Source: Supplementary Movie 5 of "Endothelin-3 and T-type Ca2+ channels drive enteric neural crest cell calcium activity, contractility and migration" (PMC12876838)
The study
The authors image calcium in enteric neural crest cells, the migrating cells that form the gut's nervous system, in embryonic mouse guts kept alive ex vivo in agarose. They apply drugs and ligands to test which signals and ion sources affect calcium activity, and how this relates to migration.

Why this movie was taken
It is part of the tests of where the calcium comes from. EDTA (2 mM) binds extracellular calcium; endothelin-3 (Edn3, 10 nM), a peptide ligand of the receptor EDNRB, is then added with EDTA still present. GCaMP6f, a calcium reporter (brighter when calcium rises), is expressed in neural crest cells and shown in grey. Single panel, after an opening title card; printed labels give the treatment. The related EDTA measurements were at E11.5 at the ileo-cecal junction; stage and region are not confirmed for this movie. Spinning-disk microscope, x10; the methods state 1 Hz acquisition. Printed clock in min:s, reading 13:10 at the end. Scale bar 50 µm.

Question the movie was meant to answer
What happens to calcium signals in these cells when extracellular calcium is removed, and when endothelin-3 is then added?

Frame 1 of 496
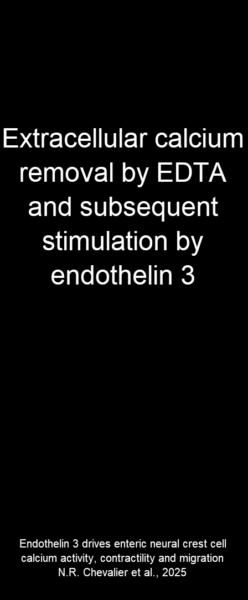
Enteric neural crest cells enter the embryonic gut and colonise it largely from head to tail, moving as interconnected chains through the mesenchyme before forming the neurons and glia of the enteric nervous system. Gut mesenchyme supplies endothelin-3, and the crest cells carry its receptor, EDNRB; in mice and humans, loss of either leaves the distal bowel without neurons. EDNRB is a G-protein-coupled receptor. In other cells it can act through Gq and phospholipase C to make IP3, which releases calcium from the endoplasmic reticulum, while plasma-membrane channels can admit calcium from outside and help refill that store.

The experiment separates these two sources. EDTA should remove the inward gradient, so activity that depends on entry should fade, perhaps with a delay while chelator penetrates the tissue and stores run down. A response to Edn3 with EDTA still present would favour internal release; silence would suggest a need for entry, or stores already emptied. EDTA also binds magnesium and weakens cadherin adhesion, so changes in cell shape or contact could accompany calcium changes.

The cells' state is still unknown: this frame is only a title card naming the treatments, with no tissue or GCaMP6f signal, so baseline activity has yet to be seen.

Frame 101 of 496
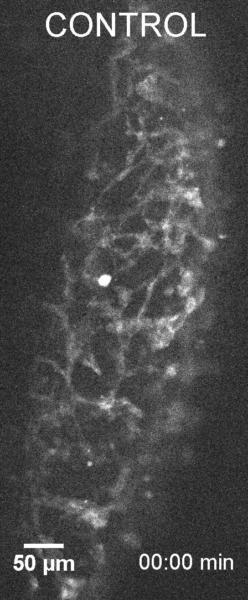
The crest cells have already built a connected network in the gut wall before any treatment. Their GCaMP6f signal outlines thin strands, one or a few cells wide, meeting at clusters and enclosing unlabelled gaps tens of micrometres across, which mesenchyme probably fills. Chains like these keep migrating crest cells in contact while they spread through the tissue.

Most cells glow only dimly, as expected if cytosolic calcium is kept low by pumps returning it to the endoplasmic reticulum or out of the cell. The brighter clusters need not hold more calcium, since overlapping cells and uneven reporter expression also raise the signal. One compact, rounded body about 15 µm across far outshines the rest: it could be a cell caught in a calcium transient, or a damaged cell that can no longer clear calcium. Whether it fades will help decide.

The clock reads 00:00 under control, so this is a starting snapshot; spontaneous firing cannot yet be judged.

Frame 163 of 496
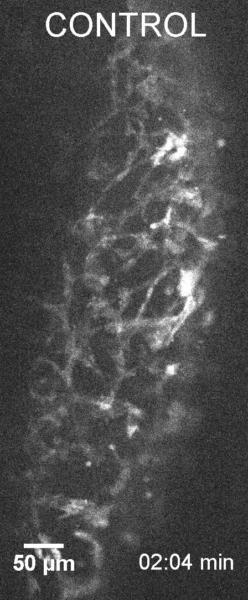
The crest cells are spontaneously active before any treatment: single cells and small groups raise cytosolic calcium at different moments while most of the network stays dim. One group near the gut's edge shines at 00:20, is back near its resting level by 00:42, and flares again at 02:04. The same cells can therefore clear calcium and fire again, probably by pumping it out or back into the endoplasmic reticulum. Chain layout barely changes, so these flashes reflect calcium rather than cells moving.

The outstanding round cell also settles: still bright at 00:20, it has dimmed by 00:42, and a faint cell body remains at its position. That favours a transient over irreversible damage.

Neighbours sometimes brighten together, but no wave crosses the whole network. Local coupling through gap junctions or released ATP is possible; a shared cue would look similar. Whether entry or stores supply the calcium remains open, but there is now a baseline against which to judge EDTA.

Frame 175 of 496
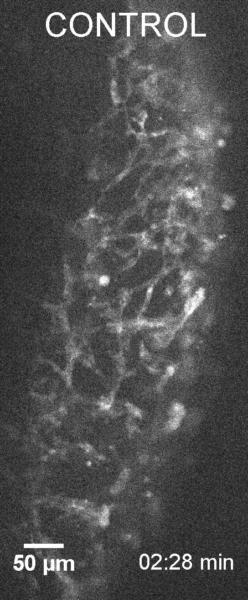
The crest cells are passing through the falling phase of several calcium transients while others begin, so activity shifts from group to group without stopping. The cluster near the gut's edge, brilliant at 02:04, fades over about 12–16 s.

The compact round cell that outshone the rest at 00:00 fires again, from the same place, at 02:06–02:08, about two minutes after its first transient. It stays near its peak through 02:28, just as it held a plateau for over 20 s the first time before falling to rest within about 8 s. Repeating this shows that it is a living, signalling cell rather than a damaged one. GCaMP6f itself responds much faster than such a plateau, so it probably reflects prolonged release or entry, opposed by pumps. Such long transients are common with IP3-driven release, but do not prove it here.

As the cluster fades, thin processes beside it brighten from about 02:20. In the mid-gut-wall group, the signal moves from one end toward the other within seconds, then subsides. This supports local spread between touching cells, though independent firing or a shared cue remains possible. The chains hold their layout, and treatment is still control.

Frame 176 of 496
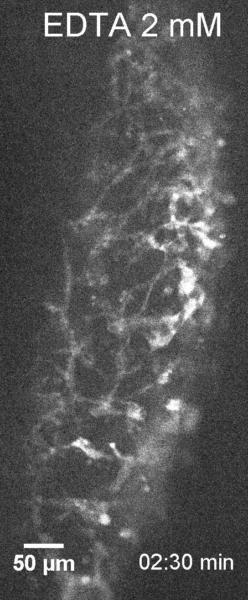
The crest cells are more active at the first EDTA time point than in any stretch of control, so calcium signalling has not stopped. The area of network lit is about four times that of the previous frame: groups along the gut's edge that were dim or only moderately lit at 02:28 are now brilliant and joined in a chain around unlabelled mesenchyme, and a few separate cells farther along the gut also shine.

These changes probably did not all happen in the 2 s shown by the clock. Several strands have shifted or changed focus and the background steps up slightly, which suggests a pause while EDTA was added. The round cell that fired at 02:06 is back at its resting level, so its transient ended during that gap.

The active cells could be releasing stored calcium, or still taking it in because EDTA has not fully reached them. Handling can also excite cells, and in other cells low external calcium opens connexin hemichannels (PMC11204158), which can release ATP. Groups also flared in control, so one frame cannot show that EDTA is the cause, but the jump is larger than the control fluctuations. The main chains remain recognisable, with no obvious loss of contact yet.

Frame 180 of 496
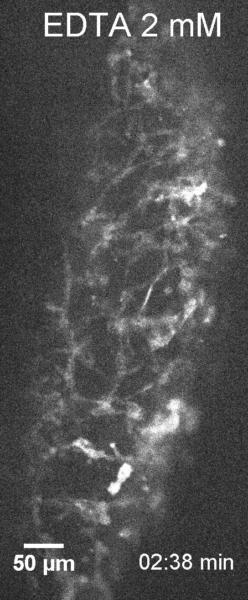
Crest cells are still starting new calcium transients with EDTA labelled as present, while earlier ones end. The brilliant chain along the gut's edge loses most of its signal within 4 to 8 s, so clearance by pumps still works. As it fades, the adjoining cell group flares by 02:34 and stays high, and a thin process nearby lights along most of its length, then dims from one end.

Farther along the gut, a compact pair of bodies, dim at 02:32, brightens at one end by 02:34 and is brilliant throughout by 02:38. That progression over some 30 µm in about 4 s would suit regenerative store release passing within or between touching cells, although staggered independent firing could look similar. A nearby edge cluster also brightens steadily.

This activity could draw on internal stores, but EDTA may simply not have penetrated yet. The fading edge chain is not evidence of block, because control transients fell just as fast. The chains still hold their layout.

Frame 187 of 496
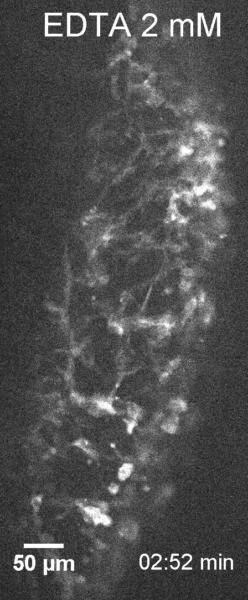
Crest cells are recruiting neighbours into new calcium transients with EDTA present, so signalling has not run down. At a strand junction, one cell brightens by 02:40, the strand beside it lights by 02:48, and a body on the other side flares by 02:52. A cluster farther along starts at one end by 02:48 and fills within about 4 s. These advances of roughly 5–10 µm/s would suit store release relayed through gap junctions or ATP, though staggered independent firing remains possible. More cells along the gut's edge also join from 02:42, and a mid-gut strand lights at 02:52.

Earlier transients are ending: the previously flaring edge cluster fades into separate rounded cells, and the compact pair dims slowly, its thin bridge and smaller body first. The fading bridge need not mean broken contact, since little cytoplasm gives little signal.

Continued recruitment suggests stores still hold calcium, but incomplete EDTA penetration could also allow it. Several groups now overlap in activity, perhaps an early excitatory effect of handling or calcium withdrawal.

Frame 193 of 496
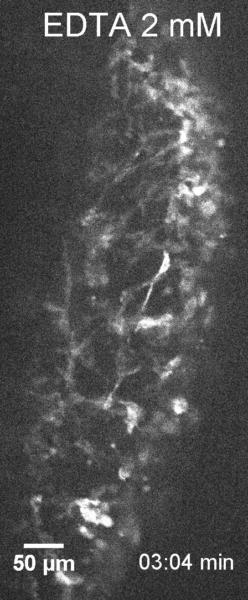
Crest cells are passing calcium activity into parts of the network that were quiet, about half a minute into the EDTA record. The active group at the gut's edge subsides unevenly, while the adjoining chain, dim until 02:58, lights by 03:00 together with a process reaching inward from it. By 03:04 the activity extends over roughly 100 µm of edge. Much of that chain rises within one 2 s step, so a travelling relay, near-synchronous firing and a shared trigger all remain possible.

One spindle-shaped cell shows the order better: its long process brightens by 03:00–03:02, and its body becomes brilliant only by 03:04. Calcium probably rose first in the process, perhaps where it touches a neighbour, then spread by regenerative release.

The junction cell and compact pair dim, so clearance persists. New recruitment still fits usable stores, or calcium outside that EDTA has not yet removed. The strands keep their layout, with no visible loss of contact.

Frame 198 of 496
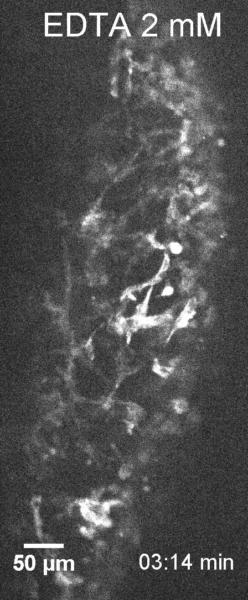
The crest cells now produce the clearest local spread of calcium so far, about 40 s into the EDTA record. From the spindle-shaped cell, the signal runs along a second branch, covering about 40 µm by 03:08 (roughly 10 µm/s) and filling a forked end. Cells at the base of the network brighten alongside. By 03:10 a rounded cell and a thin process light at the spindle's opposite end, followed by an adjoining body at 03:12. This is calcium filling existing cells and processes, not growth, which would take far longer.

The order and contacts favour a relay, probably regenerative store release passed on by gap junctions or ATP. A separate round cell flares by 03:12 without a visible bridge to its active neighbours, which suggests a diffusible signal such as ATP, an out-of-plane contact or independent firing.

The edge chain that lit at 03:00 is already fading, so clearance continues. Such vigorous spread shows that the EDTA exposure so far has not silenced signalling, though penetration remains uncertain.

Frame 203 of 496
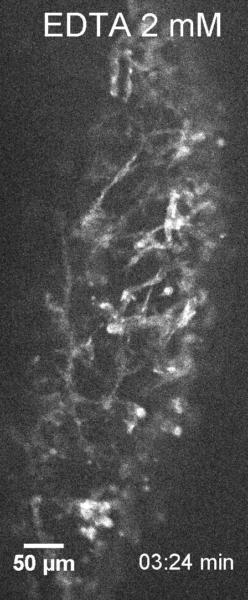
The crest cells carry calcium activity onward into neighbours while the earlier responders recover. Beside the brilliant round cell, a contacting process is already lit at 03:14, and the bodies next to it fill over the following 6–8 s. A strand junction just beyond brightens by 03:20, and its branches light both back toward the round cell and outward along the strand by 03:22–03:24. This stepwise advance, again several µm/s, strengthens the case for a local relay, probably by gap junctions or ATP, though it does not separate the two.

The round cell then falls almost to background by 03:24, and the spindle dims first at the end nearest it, so pumps outpace release once a transient has run its course. Inactivated IP3 receptors or a partly drained store may hold these cells quiet while the signal moves on.

Elsewhere, a long thin strand brightens by 03:18 and separate rounded cells flare by 03:20–03:24, so new starts continue about 50 s into the EDTA record. Sustained recruitment fits usable stores, but incomplete calcium removal remains possible.

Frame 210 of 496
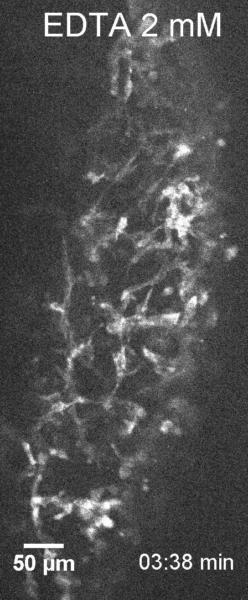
Crest cells across much of the network now fire in overlapping transients, more widely than in the control frames seen so far, over a minute into the EDTA record. The strand-junction group nearer the gut's edge becomes brilliant by 03:26–03:28, its signal reaches an arch of adjoining cells and a body at its base by 03:32, and it then dims unevenly. Near the bottom of the network, a chain along the opposite edge lights over about 60 µm by 03:32, and cells bridging it to an already active cluster fill by 03:36–03:38. Some of that bridge brightens first beside the cluster, so two active groups may be feeding it.

Isolated starts by 03:28 and 03:34 suggest that contact relay is not the only trigger. Low divalents probably raise excitability, perhaps through hemichannel ATP release or membrane depolarisation, with stores supplying calcium, but residual entry and handling remain possible. The long strand lit at 03:18 fades, so clearance continues, and the chains remain connected.

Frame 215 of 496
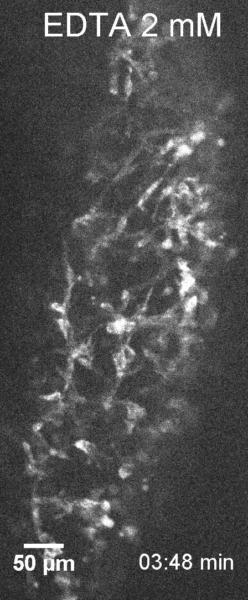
Crest cells go on trading calcium activity between neighbours, nearly 80 s into the EDTA record, with recovery and recruitment side by side. The junction cell within the network becomes brilliant in one 2 s step by 03:40, as the active end of its connecting strand dims, and the group beneath it brightens by 03:42. The junction cell stays high for at least 8 s, so its rise is much faster than its clearance.

Near the gut's edge, a compact body flares by 03:40, but the chain above it does not simply fill outward from there: its far end brightens first by 03:44, then the signal fills back toward that body by 03:48. A second input, or a cell with a lower firing threshold, probably started it. A long strand nearby also lights progressively, and a separate cell lower in the network fires by 03:46.

The large edge cluster and the lower chain subside. Repeated full-strength starts favour usable stores, though calcium remaining deep in the tissue could still contribute. The strands stay connected.

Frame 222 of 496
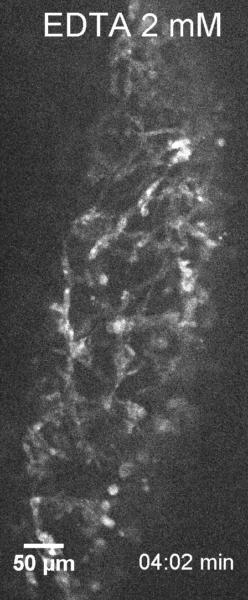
The crest cells still start new transients about 90 s into the EDTA record, but recovery now outweighs recruitment in several groups. In the long diagonal strand near the gut's edge, the already active end stays high while the far end brightens gradually from 03:52 to 04:02, so activity comes to occupy more than 100 µm of chain. A small body attached to the first segment lights only at 04:00, which suggests a delayed response to its active neighbour, probably through contact or ATP. Along the opposite edge, a strand brightens over about 50 µm by 03:56–03:58, then begins to dim.

A triangular cell group peaks near 03:52 and subsides within seconds, whereas the junction cell that fired at 03:40 takes about 20 s to dim clearly. Cells therefore differ in how long release or entry outlasts pumping. The arch and its neighbours also fade, although isolated round cells flare at 04:02. This dip could be the trough between bursts or the first sign of store depletion; it is too brief to tell.

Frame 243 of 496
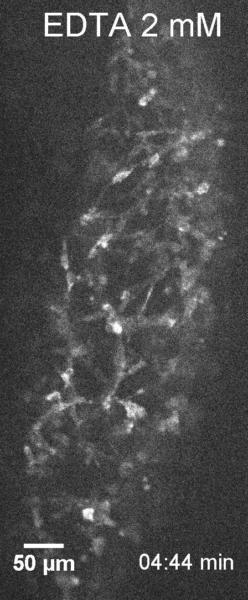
Individual crest cell groups that had recovered fire again more than two minutes into the EDTA record, but the network as a whole does not return to its earlier height. The area lit falls to about half its peak by 04:10 and stays there, close to control level, so the excited phase lasted about 80 s and has passed. In the chain along the opposite edge, one cell near its lower end flares by 04:16, and about 100 µm of chain becomes brilliant by 04:24. As the chain dims at 04:36, a connecting branch below it lights, so activity shifts along the network over tens of seconds, slower overall than the earlier local relays.

The junction cell, which had been dimming since its 03:40 transient, fires again by 04:38. A process on one side lights from 04:24 and the strand beneath by 04:30, so either could have triggered it. The roughly one-minute gap would allow receptors to recover and stores to refill, probably by recycling calcium internally, although residual entry remains possible.

The round cell that fired twice in control fires a third time at 04:02–04:30, again with a long plateau. Cells can thus still mount full transients, while fewer do so at once; partly drained stores or fading excitability could explain the fall. The main strands stay connected.

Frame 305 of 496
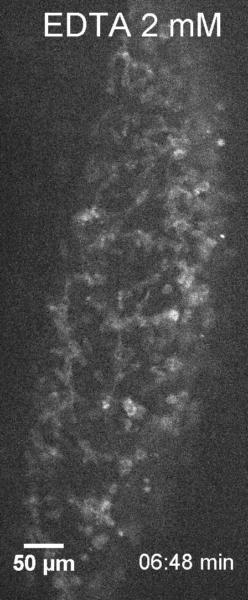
The crest cells are falling largely quiet, about three to four minutes into the EDTA record. At 05:04 the long strands near the gut's edge and a branched cell group still flare strongly, and at 05:26 activity occupies the opposite-edge chain and a few lower cells. By 05:46 only scattered cells shine, including the junction cell firing again about a minute after its last transient, and by 06:06 almost none do. One body in a small cluster switches on at 06:20–06:22, holds a plateau and has largely recovered by 06:48.

This completes the decline that began near 03:50. It suits stores that supported firing at first but ran down as EDTA penetrated and blocked refilling, although lost entry itself or reduced excitability could contribute. The late flare shows that at least one cell can still mobilise calcium.

Dim cell bodies remain, so the reporter and cells are not lost. The chains are still continuous and keep their layout, though side processes look thinner and some lower cells rounder. Weakened cadherin adhesion could begin this way, but low calcium also makes thin processes harder to see.

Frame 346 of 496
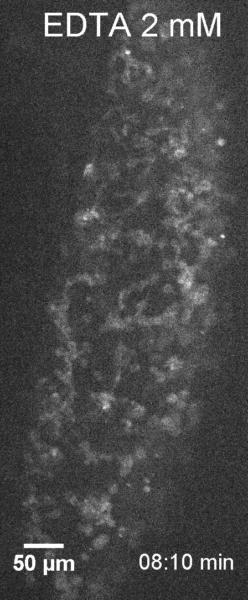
The crest cells stay almost silent through four to five and a half minutes of EDTA, so the decline was a sustained loss of activity rather than a trough between bursts. Two bodies still bright at 06:48 return to rest by 07:02, showing that clearance still works. After that only rare single cells fire: one near the lower end of the network at 07:28, dim again by 07:42, and one at the gut's edge, brilliant at 07:56 and fading by 08:10. A small cluster also brightens modestly at 08:10. None of these flares visibly recruits a neighbouring chain, unlike the early relays.

Meanwhile the network itself changes. Strands that were continuous at 06:38 break up, and by 07:28–08:10 several near the head of the field have given way to separate, rounded cells with dim centres, probably the nuclei, which hold little reporter. Other chains look beaded. The recording is unbroken here, so the crest cells are probably rounding and letting go of one another as EDTA strips calcium from cadherins and integrins, although slow focus drift could contribute.

A few cells probably keep usable stores, while most are too depleted, too unexcitable or now too separate to pass a signal on. This quiet state gives a good baseline for Edn3: a response now would argue that releasable calcium remains inside.

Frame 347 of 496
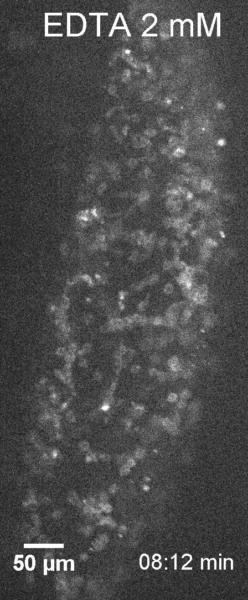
The crest cells remain mostly quiet, with no new wave and no chain recruited. Many bodies across the network look sharper or slightly displaced at once, the background steps up a little as it did when EDTA was added, and the gut-edge cell that was still fading is now lost in the background. The 2 s clock step is too short for so many cells to move, so a pause, refocusing or tissue shift is likely, perhaps as the bath was handled. The label still reads EDTA, so this cannot be credited to Edn3. Whatever was done, no burst of firing follows in this frame.

A compact body at the lower end of a thin strand now stands out. It had already held a steady, raised signal for nearly two minutes, so the gain is better explained by the focus change than by a new transient. A small edge cluster is also brighter, probably for the same reason.

The separate, rounded bodies with dim centres that appeared over the last minute are clearer in this view, which supports real rounding under weakened adhesion rather than blur alone. Some thicker chains are still recognisable, so the break-up is partial.

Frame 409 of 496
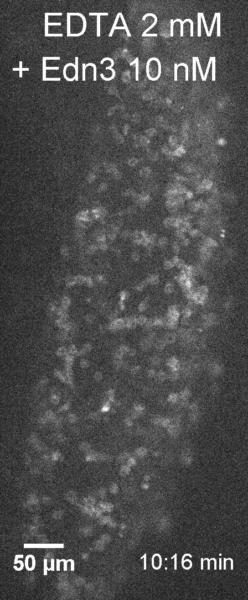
The crest cells show almost no response to Edn3 yet: the label is present from 09:50, and by 10:16 no chain or group has lit. At most, one body at an end of the cross-gut strand is just starting to brighten. Before this, the network stayed nearly silent, with isolated flares in the lower cluster by 08:32, in a cell beside it at 08:54 and in a gut-edge body at 09:34. Each is gone within about 20 s, with no neighbours visibly recruited, so a few cells still release and clear calcium without relaying it.

The 26 s delay could mean that stores are too depleted for IP3 to release much, or that the response needs entry. The peptide may also still be diffusing in, so this is not yet a negative result.

The compact strand-end body has kept a steady signal for two minutes since 08:12; sustained high calcium, damage or dense reporter fits that better than a transient. Its strand is now visible only near that body, and other chains look patchier. With no break in the recording since 08:12, this suits continuing loss of adhesion and retraction of processes, though slow focus drift is not excluded.

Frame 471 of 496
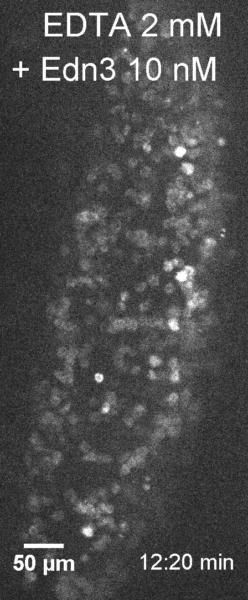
The crest cells respond to Edn3 despite EDTA, so their long silence did not mean that stores were empty everywhere. One cell at an end of the cross-gut strand is brilliant by 10:18, about 28 s after the label appears, and cells along the nearest edge of the gut follow at 10:20–10:28. A row of rounded cells slightly farther in is brilliant at 10:52–10:58, and by 12:00 cells nearer the middle flare. The first responders lie about 70 µm from that edge on average, those first firing after 12:10 about 140 µm. This delay and loose inward order suggest peptide diffusing in from that side, although the lower cluster fires early and edge cells are still firing at 12:20.

Probably EDNRB drives Gq and IP3 production, releasing stored calcium. Most flares last only about 10–25 s, so release is transient and clearance persists.

The response is mostly cell by cell. In one short strand, the upper cell fires by 10:54, the middle one at 11:22 and the lower one at 11:46–11:50, under 1 µm/s and far slower than the early relays; staggered peptide responses or weakened coupling could explain this. Residual calcium or an effect of adding solution remains possible without a vehicle control.

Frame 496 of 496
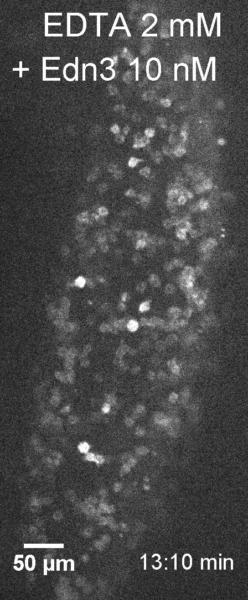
The crest cells sustain and extend their Edn3 response more than three minutes after the label appears, still with EDTA present. Near one edge, cells already active at 12:20 are followed by rounded cells farther inside at 12:36–12:44, then by a cell near the opposite side at 12:54 and another, lower on that side, at 13:10. This strengthens the case for peptide diffusing across the gut, although near-edge cells still fire at 13:02. Most flares dim over about 10–30 s, so pumps still clear calcium.

Recruitment remains largely cell by cell: along the cross-gut strand, activity appears at one end, then the other, then the middle, unlike a relay. One lower pair lights at 13:02 and its neighbour by 13:10, so some local coupling may persist.

Widespread release makes general store depletion a weaker explanation for the EDTA silence than I suggested earlier. Calcium entry probably sustains spontaneous firing, whereas EDNRB can probably tap stores through IP3. Residual calcium and the missing vehicle control still limit that conclusion.

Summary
Enteric neural crest cells form a network of chains in the gut wall and keep resting calcium low, with spontaneous transients that clear within tens of seconds. In control (00:00–02:28), single cells and small groups fired; one round cell fired twice, two minutes apart. In EDTA (from about 02:30), activity first rose: for about 80 s roughly two to four times the control area was lit, depending on the baseline used, and transients appeared to pass between neighbours at several µm/s, probably through gap junctions or ATP. From about 03:50 activity fell to near control level, though some groups fired again, and by about 05:56 it stopped. Only isolated cells then flared until 10:16, without visibly recruiting neighbours. From about 06:40 strands broke up into separate, rounded cells.

Edn3 was labelled from 09:50. The first cell was brilliant by 10:18 and edge cells by 10:20–10:28; scattered cells were still firing at 13:10. Probably EDNRB releases stored calcium through Gq and IP3, while spontaneous firing needs external calcium, either directly or to maintain excitability.

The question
Calcium signals did not stop at once in EDTA: they increased for about 80 s, then declined to rare single-cell flares after about three and a half minutes (frames 176–215, then 216–280). Edn3 restored transients at over a hundred sites with EDTA still present, starting about 28 s after its label (frames 410–496). Sustained spontaneous activity therefore appears to depend on external calcium, and Edn3 can probably mobilise internal stores. A companion movie, in which a T-type calcium channel blocker nearly silences these cells, also supports entry. The movie answers clearly what happens, but only partly where the calcium comes from. It is one gut, free calcium deep in the tissue is unknown, EDTA also binds magnesium, and there is no vehicle control or store-depletion test.

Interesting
First, EDTA excited the cells before silencing them. Low divalents may open connexin hemichannels (PMC11204158) or depolarise cells, and purinergic receptors are reported to contribute to transients in these early cells (cited in PMC11363105). The rise is clear, its cause uncertain: it begins at a break in the recording, so handling could contribute. Companion movies show no such burst after channel blockers, but those drugs suppress firing. Vehicle addition, hemichannel blockers or apyrase would test this.

Second, the cells rounded and many strands broke up: chains are continuous until about 06:38, partly separate rounded cells by 07:28–08:10, and patchier still by 10:16. Loss of cadherin adhesion, integrin attachment or process tension could explain this. It started during unbroken recording, so I am confident of the change, though focus drift may add to it. A membrane reporter, z-stacks, washout and magnesium-sparing EGTA would help.

Third, Edn3 responses were mostly cell by cell and spread loosely inward from one edge over minutes. In a companion movie with no EDTA, the same dose at E12.5 also starts at the edges but lights nearly the whole connected network within about a minute. Edgewise entry of peptide therefore probably explains the inward order, while lost contacts, poorer stores or younger age could explain the sparse response. I am fairly sure of the pattern, less of the cause. Edn3 in normal calcium on the same gut and gap-junction blockers would separate these.

